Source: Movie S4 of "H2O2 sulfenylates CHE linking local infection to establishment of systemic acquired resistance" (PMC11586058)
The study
The authors infect part of an Arabidopsis thaliana plant with bacteria and ask how a local infection is communicated to uninfected tissues. They measure defence compounds, gene expression and reactive oxygen species (ROS) in infected and uninfected tissues over time.

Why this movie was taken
It follows ROS-related signalling at the whole-plant level. The plant carries GRXS13p:LUC, a luciferase reporter driven by the ROS-responsive GLUTAREDOXIN 13 promoter; brighter grey levels should mean more reporter light. It reports promoter activity, not ROS directly. Whole leaves were inoculated with Psm ES4326/avrRpt2, an avirulent strain of Pseudomonas syringae pv. maculicola (OD600 = 0.01). Two leaves are labelled "Local", taken to be the inoculated ones; the other leaves are unlabelled. One greyscale panel shows one plant. The printed clock runs from 0 h to 48 h over 49 frames, so about 1 h per frame (inferred). No scale bar is visible in the first or last frame, and no mock-treated plant is shown in them.

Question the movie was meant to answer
Does reporter signal change after whole-leaf inoculation, and if so, where in the plant and when?

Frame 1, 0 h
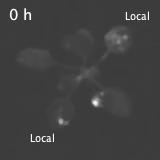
The plant is an Arabidopsis rosette: leaf blades joined by petioles to a short central stem, where young leaves form and the leaves' vascular systems connect. The two "Local" leaves carry bacteria delivering AvrRpt2. From other work, this protease cleaves the host protein RIN4, and the cleavage activates the immune receptor RPS2, apparently through the RIN4 fragments rather than RIN4 loss alone (PMC13378167). The infected cells then mount a strong response with ROS production and often cell death, and mobile signals leave through the vasculature to prime distant leaves. GRXS13p:LUC asks where and when cells switch on a ROS-responsive promoter, although light output also depends on luciferin, ATP and oxygen.

At 0 h the reporter is already active, but unevenly. One Local leaf glows in patches across its blade and along part of its petiole, while the other is dim apart from a focus near its tip. The strongest focus lies at the basal edge of an unlabelled leaf, so it cannot simply mark inoculated tissue; damage or an ageing cotyledon beneath is possible. The paper's other reporter plants also start with foci in unlabelled leaves. The rosette centre is weakly active, and the remaining blades are near background. The Local patches probably reflect infiltration stress or earlier activity, since immune-driven luciferase needs time to accumulate. Later changes must be judged against this uneven baseline, without a mock plant.

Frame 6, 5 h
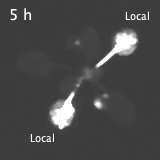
The two inoculated leaves have now switched on the GRXS13 promoter strongly, while the rest of the rosette has not. In the Local leaf that glowed in patches at 0 h, the diffuse glow fades by 2 h, which supports a transient infiltration response, but a central focus meanwhile brightens. From 3 h its midvein region and petiole light up, and activation extends toward the stem. The other Local blade starts to rise in the same hour and keeps pace; only its petiole follows about an hour later. By 5 h roughly two-fifths of each blade is saturated and paler margins remain.

This delay and steep rise fit RPS2-triggered immunity, with sustained ROS probably driving transcription. In the paper's plants given the same bacterium without AvrRpt2, the inoculated tissue rises several hours later, so the early timing probably depends on effector recognition. The petiole front suggests that a signal leaves along the vasculature and activates cells on its way, although spread of inoculum or staggered activation could look similar. The rosette centre stays weak and the unlabelled blades dim, apart from small foci, so no clear systemic response has begun.

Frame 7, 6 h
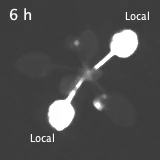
The immune response has now recruited essentially the whole of both inoculated blades: the paler margins still visible at 5 h have reached saturation along with the centres. Cells at the margin probably lagged because they received fewer bacteria or responded later, though a signal from neighbouring responding cells could also have recruited them. Saturation now hides any further rise or local cell death.

Activation also strengthens toward the stem, mainly in the Local leaf whose petiole lagged. Its stem-side stretch, weak with one focus at 5 h, now glows strongly, yet a dimmer gap separates it from the blade-side stretch. This weakens the earlier idea of a simple continuous front; a fast vascular signal could activate segments at different rates, or overlying tissue could block light. The other petiole's bright zone barely advances.

The rosette centre and adjoining young leaves brighten slightly, possibly an early response near the vascular junction, but scattered light could contribute. The larger unlabelled blades remain near baseline.

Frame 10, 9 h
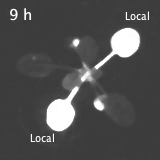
The response has now spread beyond the inoculated leaves: from 7 h the rosette centre and the petioles of unlabelled leaves brighten, followed by a faint midvein in one older leaf. A young leaf's blade also rises clearly, while the larger blades gain only slightly, apart from a first small focus in one older blade by 9 h. This order fits a mobile signal leaving the Local leaves, crossing the vascular junction and activating cells near veins early. In the paper's other reporter plants the rosette centre likewise responds after the inoculated leaves, and both steps come later with the strain lacking AvrRpt2, which supports a link to the local response. Scattered light cannot easily explain such distinct petioles, although the promoter does not identify the signal.

The dim gap in the Local petiole shifts stemward with the young leaf, and a stretch that was bright at 6 h darkens. This favours shading by that leaf over uneven activation, and the other Local petiole's sharp end may have the same cause.

The two strong foci intensify on roughly opposite sides of the stem, probably on partly covered cotyledons. Ageing or damage could add to any systemic input there, and no mock plant separates these.

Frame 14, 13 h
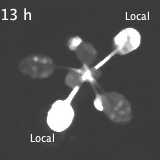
The two sides of the response now diverge: one inoculated leaf begins to lose reporter output while uninfected leaves gain it. In that Local leaf a small basal spot drops below saturation at 11 h, then dimming extends along the midvein region and widens across the base by 13 h, also reaching the adjoining petiole. The blade outline contracts too. Hypersensitive cell death probably explains this, since dying cells lose ATP and tissue collapses, but promoter shutdown, luciferin depletion or leaf curling could contribute. The paper's second plant with this strain also loses local signal from about 11 h, whereas the whole-leaf plant given bacteria without AvrRpt2 does not, which favours the hypersensitive response. The other Local blade remains mostly saturated.

Systemic activation now builds in the large unlabelled blades. The single focus seen at 9 h is joined by others from 11 h, and both blades rise steeply by 12–13 h. This resembles the systemic microbursts described in other work, where small cell clusters respond first. The faint midvein no longer stands out, so vein-first activation within blades is less certain. The rosette centre saturates by 13 h, consistent with strong activation at the vascular junction. Unlabelled tissue brightens over 12–13 h in the other reporter plants as well, so time of day may contribute. Leaf movement may also expose more of the centre and upper cotyledon-like focus.

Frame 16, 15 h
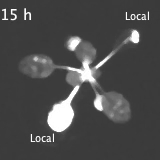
The first inoculated leaf now loses nearly all its light, most likely because hypersensitive death has swept its blade. A sharp-edged distal sector goes dark by 14 h, and by 15 h only a patch at the far margin stays saturated. Such rapid loss by whole sectors favours failing ATP and tissue collapse over promoter shutdown alone, since existing luciferase should fade more gradually; veins may bound the sectors, and folding could hide some tissue. Its petiole dims from the blade end toward the stem. The other Local leaf stays mostly saturated, though its basal shoulder has drawn in.

Systemic activation jumps between 14 and 15 h: unlabelled petioles brighten sharply, strongest near the stem and weaker outward, and one young leaf lights up at its blade base. This gradient fits a signal distributed from the vascular junction. The collapse may have released a further signal, but timing alone cannot show that. The larger blades gain little overall, while their foci persist and the strongest ones in one leaf sharpen further, so activation there remains concentrated in small cell groups.

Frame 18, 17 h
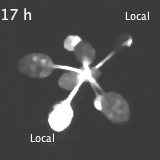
Systemic activation now travels outward along unlabelled petioles, while both inoculated blades lose signal. In one older leaf, the strongly active zone reaches about halfway along the petiole at 15 h and almost the blade base by 17 h; another older petiole brightens outward more weakly. A signal leaving the vascular junction could do this, although a graded response with different delays would also look like a front. It is far slower than the electrical or calcium waves known from other work, so it probably shows reporter build-up rather than signal speed. The large blades do not follow: their foci persist without a clear gain.

The collapsing Local leaf keeps only a shrinking, dimming remnant, which draws toward the stem as though the leaf is wilting. Its petiole fades from the blade end. The second Local leaf is also contracting: its saturated area has fallen by about a quarter from its peak at 10 h, mainly at the basal shoulder, through localized cell death or curling. A young leaf moves aside and uncovers this leaf's continuously active petiole, strengthening the shading explanation.

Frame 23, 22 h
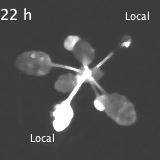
The systemic petiole response now passes its peak and recedes. In the older leaf whose petiole had been strongly active almost to the blade base, activity holds through 18 h, then retreats until only the stem-side half stays bright by 22 h; other unlabelled petioles change less. Firefly luciferase activity usually lasts only hours in luciferin-supplied plants (PMC5117186), so promoter output in that petiole has probably fallen as the mobile input waned. The large blades keep their level and foci, which argues against plant-wide luciferin loss. Because the bright zone shrinks back along the path it grew, the apparent outward front at 17 h was more likely a rising and falling gradient.

The second Local leaf draws in and becomes ragged along one margin, mostly by 19 h, then changes little. Localized death or curling fits, but most of the remaining blade and its petiole stay saturated, unlike the first leaf's rapid collapse. In that collapsed leaf, a small remnant loses its last saturated tissue by 19–20 h, then rebrightens by 22 h beyond a dark stretch of petiole. The middle of its petiole follows the same course, lowest at 18–20 h and slightly recovered by 22 h. Some cells in both places therefore probably survive, although folding could concentrate the remnant's light.

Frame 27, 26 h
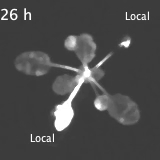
The systemic response now falls sharply at its hub while the remaining activity becomes patchier in the blades. The saturated zone around the vascular junction contracts to a compact core, mostly from 24 h, as the adjoining young leaf base loses its strong signal and unlabelled petioles dim further. The rosette centre dims from about the same hour in all four of the paper's reporter plants, whichever strain they received, so a day–night or clock effect on promoter or luciferase activity is a likely cause; waning mobile input could add to it here. Both cotyledon-like organs also fade; the lower one does so while becoming less covered, so its decline is not shading.

Blade foci are turning over. In one large older leaf, two foci along one margin fade while one at the opposite margin peaks at 24 h and new patches appear nearer the tip; in the other, a focus near the margin sharpens. One young leaf brightens along its margin by 24 h, perhaps a late local response, although its outward movement and changing tilt could contribute. These opposing changes again argue against uniform luciferin loss.

The second Local leaf's saturated area is now about 40% below its peak. In the collapsed one, the surviving remnant strengthens and its dim surroundings shrink, while its petiole continues to brighten to 24 h and then eases, so live cells there are responding again.

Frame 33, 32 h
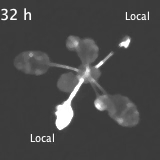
The systemic response at the vascular junction now falls away, while tissue connected to the inoculated leaves stays active. The saturated hub shrinks stepwise and drops below saturation by 32 h, and unlabelled petioles dim further. The rosette centre declines over the same hours in the paper's other three reporter plants, so a daily rhythm probably contributes alongside any loss of mobile input. Young leaves draw inward late in the interval, possibly a rhythmic movement too, so some shading could add to the loss. The upper young leaf's marginal gain fades, making its earlier brightening a transient or tilt effect.

The collapsed Local leaf does the opposite: its remnant's saturated area grows modestly and its petiole stays active. The stem-side stretch, near saturation since 24 h, saturates over a greater length as the neighbouring young leaf moves, which partly reflects uncovering; the exposed stretch nearer the blade also gains, which does not. Surviving cells there probably sustain or renew promoter activity, perhaps from lingering bacteria or signals from dying tissue. The second Local leaf stays saturated over a slowly shrinking area.

Blade foci keep turning over: in one large leaf the focus on one margin weakens, while a focus on the opposite margin that had faded by 29 h sharpens again by 32 h; the other leaf's marginal foci strengthen. Small cell groups therefore seem to respond independently of the fading hub.

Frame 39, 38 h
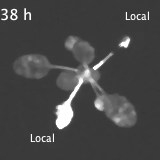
The systemic response stops declining at the vascular junction and becomes more patchy in the blades. The rosette centre reaches its lowest level at 35 h and brightens again by 37–38 h, along with nearby petiole bases of the lower leaves. The paper's other three reporter plants reach a similar low at 34–36 h and then rebound, although they received different strains or half-leaf inoculations. A rhythm of about a day therefore explains this better than renewed signalling from the Local leaves, although moving leaves may also expose the hub.

Both large unlabelled leaves gain, but differently. One brightens in patches across its distal half, with a step at 36 h; the other rises more diffusely to 34 h and then holds, while its sharpest focus peaks at 34 h and softens. Local cell groups may set their own activity on top of the shared rise, and changing leaf tilt could add to the difference.

The upper young leaf swings across the cotyledon-like focus, so that organ's dimming is partly shading. The same movement uncovers more of the collapsed Local leaf's saturated petiole, so its apparent stemward extension need not be new activation. Its remnant remains saturated. The second Local leaf stays active, but its ragged basal margin starts to drop below saturation from about 37 h and the saturated area keeps shrinking.

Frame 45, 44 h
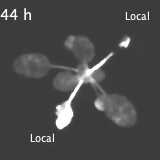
Reporter activity strengthens along the collapsed Local leaf's petiole while the systemic response keeps fading in most blades and petioles. The gap between that petiole and the stem fills from 39 h and is saturated by 42 h. Outward-moving young leaves may have uncovered it. The exposed stretch toward the blade also rises, clearly at 43–44 h, to near saturation next to the already bright part and less toward its end, which shading cannot explain. This extends the recovery that began by 24 h after the fading at 15–20 h, so these cells survived and the earlier loss there was not simply death. The dark stretch before the blade remnant stays at background and is probably dead; signals from dying tissue or spreading bacteria could be driving its neighbours.

The rosette centre saturates again as a compact spot in line with this petiole, continuing the rebound that the other reporter plants share. Unlabelled petioles nevertheless dim and the large blades' foci soften, so the revival has not visibly launched a second systemic wave.

In the second Local leaf, more of the ragged basal margin drops below saturation, probably through spreading local death or declining promoter activity, while most of the remaining blade stays saturated.

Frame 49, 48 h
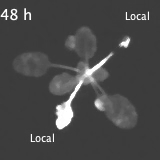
The systemic response ends the movie low and patchy, while tissue connected to the inoculated leaves stays strongly active. In the large unlabelled blades most foci fade into a dim background by 48 h, probably because their promoter output falls; a last step at 47–48 h also occurs in the paper's half-leaf plant given this strain, so lighting or imaging may have sharpened it. One young leaf does the opposite: a small group of cells near mid-blade brightens from 46 h, is sharpest at 47 h, when much of the rosette is briefly brighter, and then softens. Such a late, isolated burst fits cells responding individually rather than a second wave from the hub, although the leaf is also moving outward and its tilt may contribute.

The revived Local petiole and rosette centre remain saturated even as young leaves spread, so the revival is sustained. In the second Local leaf, part of the ragged basal margin rebrightens beside a dim patch, so the loss noted at 44 h was at least partly reversible and not simply spreading death. The lower cotyledon-like focus also strengthens against the general dimming; ageing, damage or late systemic input could drive it, and without a mock plant these remain unresolved.

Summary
In this Arabidopsis rosette, inoculated leaves activate the GRXS13 promoter first, and connected tissues follow. From other work, RPS2 detects AvrRpt2's cleavage of RIN4, triggering ROS production and often cell death. Reporter activity is uneven at 0 h, rises steeply in both Local leaves from 3–4 h and saturates both blades by 6 h. From 7–9 h the rosette centre and unlabelled petioles respond, probably to a mobile signal crossing the vascular junction. One large unlabelled blade shows a focus by 9 h, and both brighten with many foci at 11–13 h. One Local leaf loses most of its light between 11 and 15 h, probably through hypersensitive death; the other turns ragged and its saturated area shrinks to about 40% of its peak, but what remains stays bright. The systemic petiole response peaks around 17–18 h, then recedes. The hub falls from 24 h, is lowest at 35 h and partly rebounds, a cycle shared with the paper's other reporter plants. Blade foci turn over more independently. The collapsed leaf's petiole is dimmest at 18–20 h, begins recovering by 24 h and is mostly bright again from 44 h. By 48 h strong activity persists mainly in Local tissue, the rosette centre and a cotyledon-like organ.

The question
The movie answers this partly. Reporter output clearly changes, in Local blades and petioles by 5–6 h, in the rosette centre and unlabelled petioles by 7–9 h, and in the large blades mainly from 11–12 h. The 0, 9 and 17 h frames show this order. In the paper's plants given bacteria without AvrRpt2, the local and central rises come hours later, and whole inoculated leaves do not collapse as this one did, which ties the early timing and collapse to AvrRpt2 recognition. Later changes are harder to assign: the centre falls from 24 h and rises again after 34–36 h in all four reporter plants, so a daily rhythm probably shapes them. With no mock control, handling, ageing and luciferin supply remain possible contributors. Saturation hides local peaks, and overlapping, moving leaves alter apparent timing. The promoter reports ROS-responsive transcription, so the movie cannot identify ROS itself or the mobile signal.

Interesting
1. The two Local leaves meet different fates: one collapses by 15 h, while the other contracts slowly yet stays bright to 48 h. Leaf age or bacterial dose could set the threshold for death. The difference is clear, its cause a guess; inoculate age-matched leaves with graded doses, then measure ion leakage and bacterial counts.

2. The collapsed leaf's petiole fades to 18–20 h, recovers partly by 24 h and strengthens again to 44 h, despite a dark stretch before the blade remnant. Surviving cells may answer dying tissue or spreading bacteria. Revival is fairly certain, though shading affects its stem end; use labelled bacteria, viability stains and timed blade removal.

3. The rosette centre falls and rebounds on a roughly daily schedule shared across plants and strains, whereas small blade foci appear, fade and sometimes reappear on their own schedules. The clock or the light cycle may gate the shared output while blade cells respond locally. Confidence is moderate, because lighting and leaf tilt contribute; image flattened leaves in constant light with a ROS sensor and a constitutive luciferase control, in mock, *rbohD* and clock-mutant plants.

